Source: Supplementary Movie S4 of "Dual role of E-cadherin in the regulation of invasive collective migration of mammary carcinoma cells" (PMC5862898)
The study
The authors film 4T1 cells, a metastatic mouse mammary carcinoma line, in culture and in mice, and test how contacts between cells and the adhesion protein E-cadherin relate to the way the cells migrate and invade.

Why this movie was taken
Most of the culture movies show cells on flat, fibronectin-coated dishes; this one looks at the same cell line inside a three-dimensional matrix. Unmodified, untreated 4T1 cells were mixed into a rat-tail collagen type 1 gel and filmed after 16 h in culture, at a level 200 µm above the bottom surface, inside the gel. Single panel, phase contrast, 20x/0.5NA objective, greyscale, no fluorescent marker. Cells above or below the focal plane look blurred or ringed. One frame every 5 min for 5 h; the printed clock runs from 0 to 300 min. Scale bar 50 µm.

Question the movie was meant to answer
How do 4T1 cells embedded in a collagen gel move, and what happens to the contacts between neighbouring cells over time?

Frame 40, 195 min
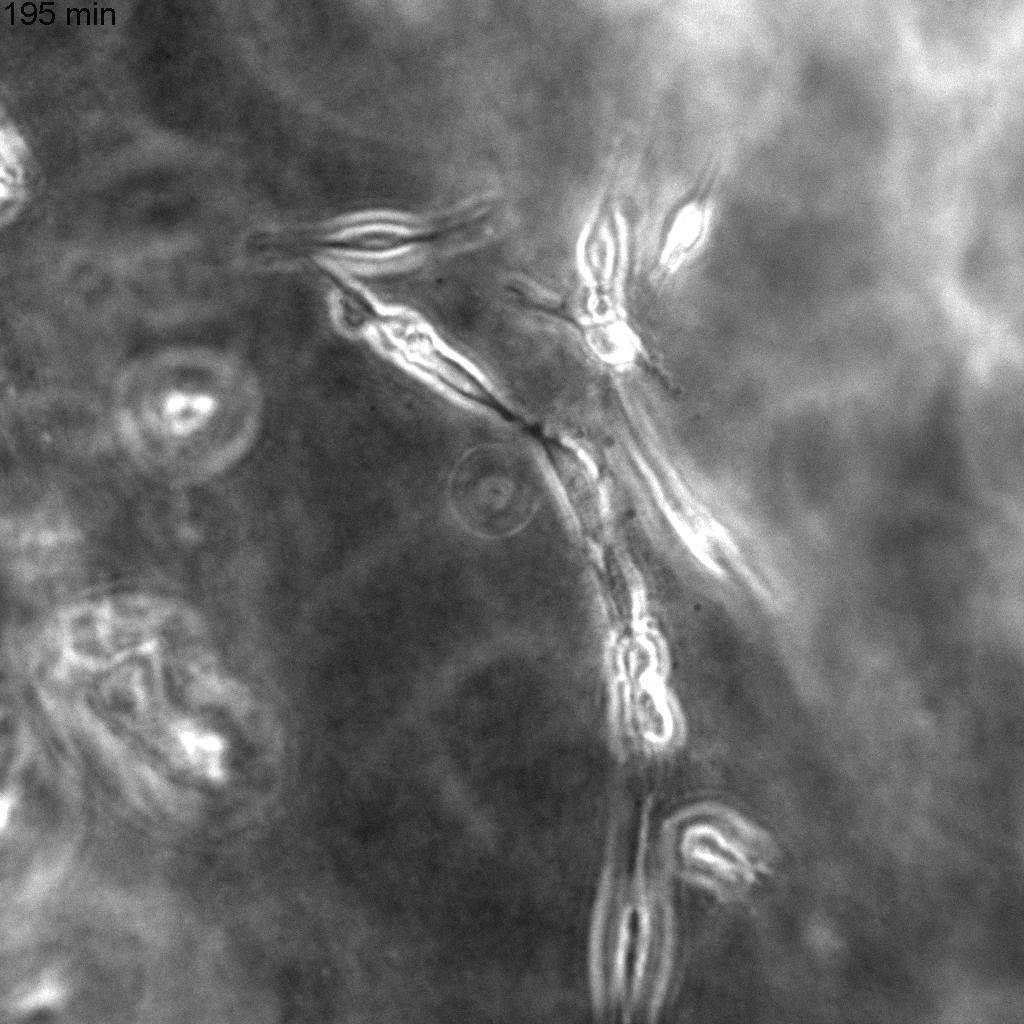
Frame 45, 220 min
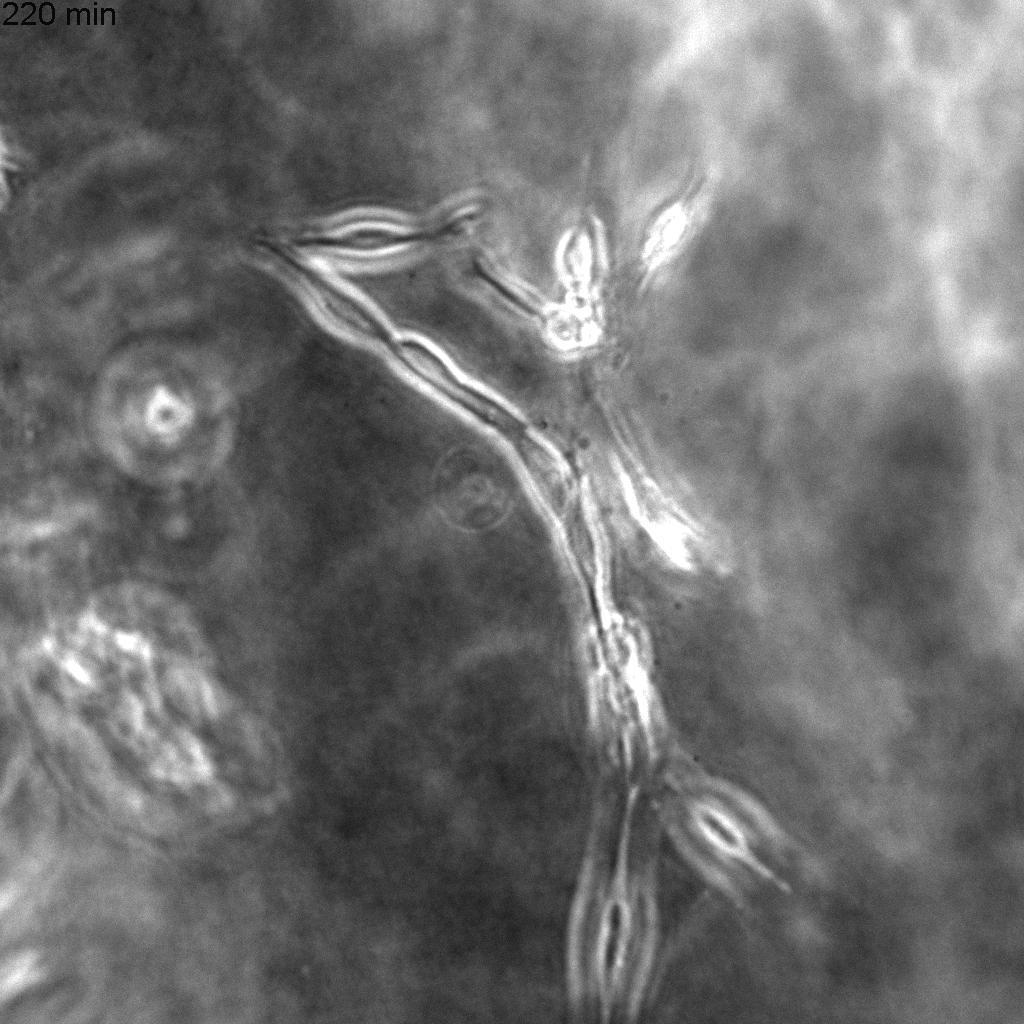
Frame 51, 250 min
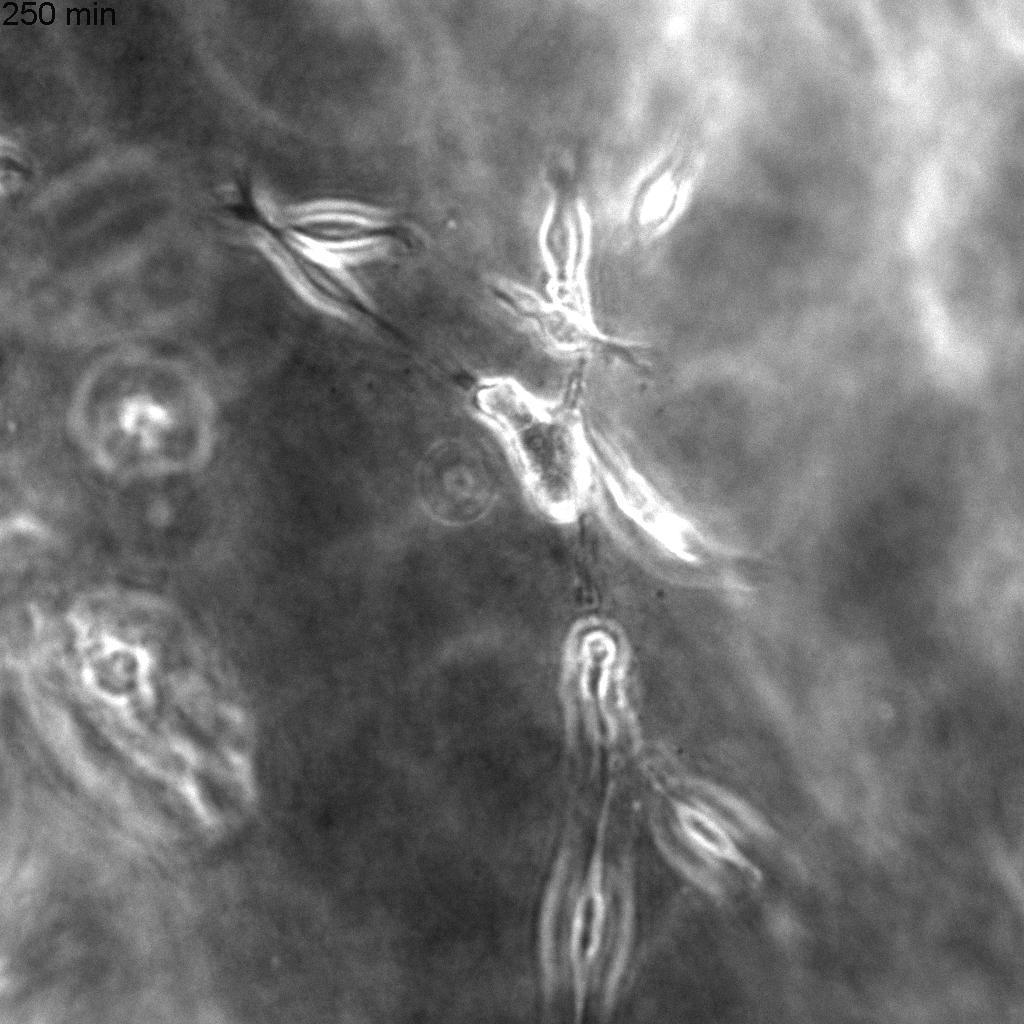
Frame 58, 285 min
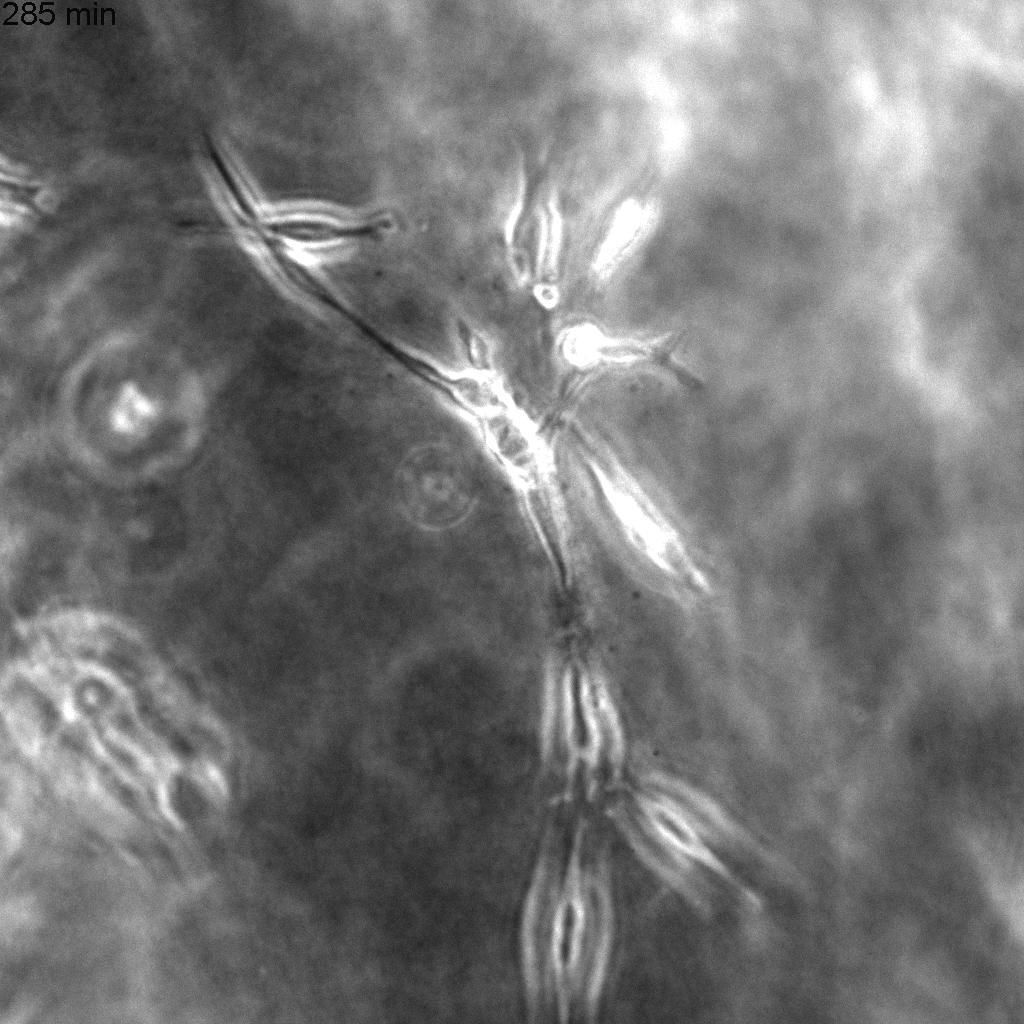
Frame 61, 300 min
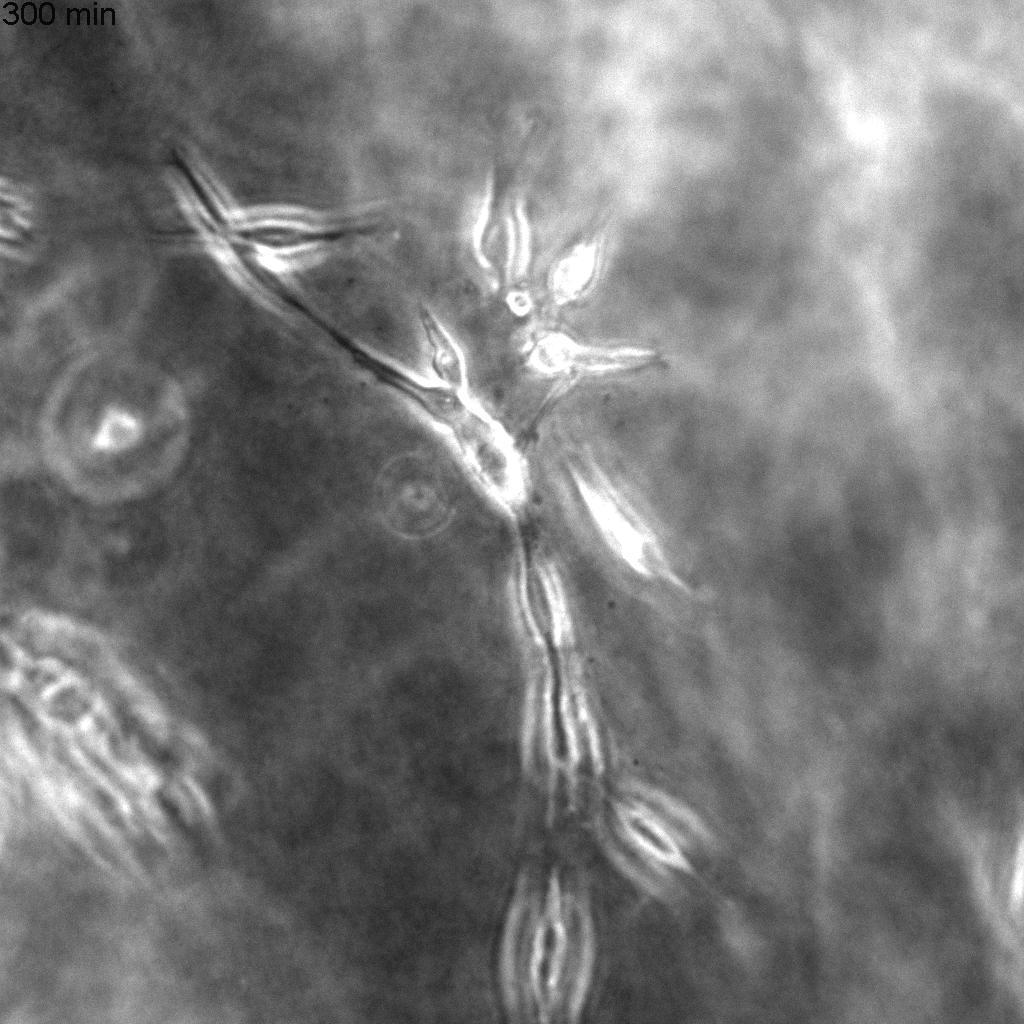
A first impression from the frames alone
The tether between the leading cell's daughters may be a late cytokinetic bridge, not a stretched adhesion. Seen: a cleft appears in the leading cell at about 175 min. Its two daughters are still joined at the cleft site at 210-220 min. From 230 min the same site is drawn into a dark thin link tens of micrometres long, which fades at mid-length by 250 min. Thicker processes then fill the same line by 275-280 min. Known: in mammalian cells abscission can lag furrowing by an hour or more, so sisters can stay joined by a midbody bridge while they crawl apart. Inference: part of the 'contact that stretches, breaks and re-forms' may be sister cells that were not yet separated. That would mean some file links are inherited from division rather than made by E-cadherin, and would change how contact lifetime is scored. The tether already present at 0 min could have the same origin.

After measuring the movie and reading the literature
A thread between newly divided cancer cells
In one film of mouse breast-cancer cells in collagen, one pair of daughter cells pulls apart about an hour after dividing, leaving a thin thread at the old division furrow that breaks and is refilled; the film cannot tell a leftover division bridge from an ordinary stretched cell-cell contact.

What cannot be tested comes first: phase contrast shows no tubulin, midbody marker, E-cadherin or dye passage, so the nature of the thread is inferred, from one event.

The first reader's description holds up. In the drift-corrected movie the leading cell rounds at 145-165 min and cleaves by 175. Its daughters stay against each other, with a waist at the former cleft, until 225 min. When the cluster side contracts, the waist is drawn into a dark thread; the gap between cell bodies grows from about 19 um at 230 min to 43 um at 240. The thread is 15-25 grey levels darker than its flanks, against about 4 (95th percentile 8) on empty gel. At 245 min a mid-length stretch falls to noise while both stubs remain. Processes then grow in from each side and meet at 275-280. The break comes 70-75 min after furrowing.

Is the thread a leftover division bridge? Site and timing allow it: reviewed work on HeLa cells gives a control abscission time of 65 min, later when daughters pull hard, and stretched bridges can rupture under migration force. The counts speak against a general claim. A long visible thread follows 2 of 7 readable divisions: 1 of 2 in this gel, 1 of 3 in S8 control, 0 of 1 in knock-down, 0 of 1 in S2. Halo at 10x could hide some. One other link in this movie, between the mother and the cluster, also thinned, lost contrast and was refilled. But it was wider and more even than the sister thread, and the kinship of its cells is unknown, so it is an imperfect control. The authors' tether in S3 also stretches, breaks and is followed by return, between cells that do not divide in the film. No midbody swelling is seen, near the resolution limit.

The source paper says that clusters arise partly after division, yet the passages read do not ask whether tethers do. Its dye test used differently coloured cells and so (inference) could not detect sister bridges. It says that tethers in this movie remained intact; for this one link the break at 245 min contradicts that.

I put an ordinary stretched contact between sisters at 50% and an unsevered bridge at 30%. Bridges stretched by crawling daughters are well known, so this would be a new case of a known kind. A midbody marker, dye passage between sisters, and tether counts split by kinship would settle it.

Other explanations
1. Late cytokinetic bridge (about 30%), 1 candidate of 2 readable sister pairs in this movie. For: same site from the 175-min cleft to the 230-min thread; break 70-75 min after furrowing, near the 65 min HeLa control abscission time in PMC9730121, which also says harder pulling delays abscission. Against: no visible midbody (weak, near resolution limit); a comparison link with a similar course; the other readable sister pair (furrow 145) is apart by 195 without a long thread; two S8 control pairs and one knock-down pair part without one, though 10x and bright halo could hide one. 2. Mixed: bridge already cut before 230, thread then made of adhesion or retraction fibres (about 13%). 3. Residue or collagen track rather than a membrane thread (about 7%): dark debris lines stay in vacated tracks and the front stub keeps its place in the gel at 245-270; against, the thread lengthens frame by frame with the retreating cell tip at 230-240. Defocus as sole cause of the fade is unlikely because the stubs stay visible, but a thread below contrast cannot be excluded.

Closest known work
Nearest: PMC9730121 (review, opened in passages): daughters migrate apart and pull on the intercellular bridge; pulling delays abscission, control 65 min. Same process if the bridge reading is right; what is left as new is one candidate in a collagen gel with reuse of the line after the break. PMC5862898 (source, opened): same cells, same stretch and return; tethers attributed to E-cadherin contact, not sorted by kinship. PMC5823655 (opened in passages): daughters break a stretched bridge by traction without midbody proteins; but 2D, after forced suspension, over hours. PMC4872764 (opened in passages): cancer cells dividing along their long axis in 3D collagen; the passages read do not describe daughters linked by long threads. PMC8196063 (search abstract only, not opened): some close-ended tubes between cells are cytokinetic bridges, so confusing the two is a known issue.

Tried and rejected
Midbody search: no discrete swelling along the thread, but widths are near the resolution limit, so absence is weak. Sister versus comparison link: similar course, but the sister thread is narrower, fainter and more uneven; n = 1 each, no statistics, kinship of the comparison pair unknown. Automatic division finder returned 8 candidates in S8 control, 19 in S8 knock-down and 2 in S2, many false or crowded; only a few were readable by eye, so no rate by E-cadherin level was computed. One isolated knock-down division (furrow about frame 7) ends with the sisters apart by frame 25 with no clear thread. EGTA movie S5 was not opened. The link already present at 0 min formed before the film, so the reader's suggestion that it comes from a division cannot be tested.

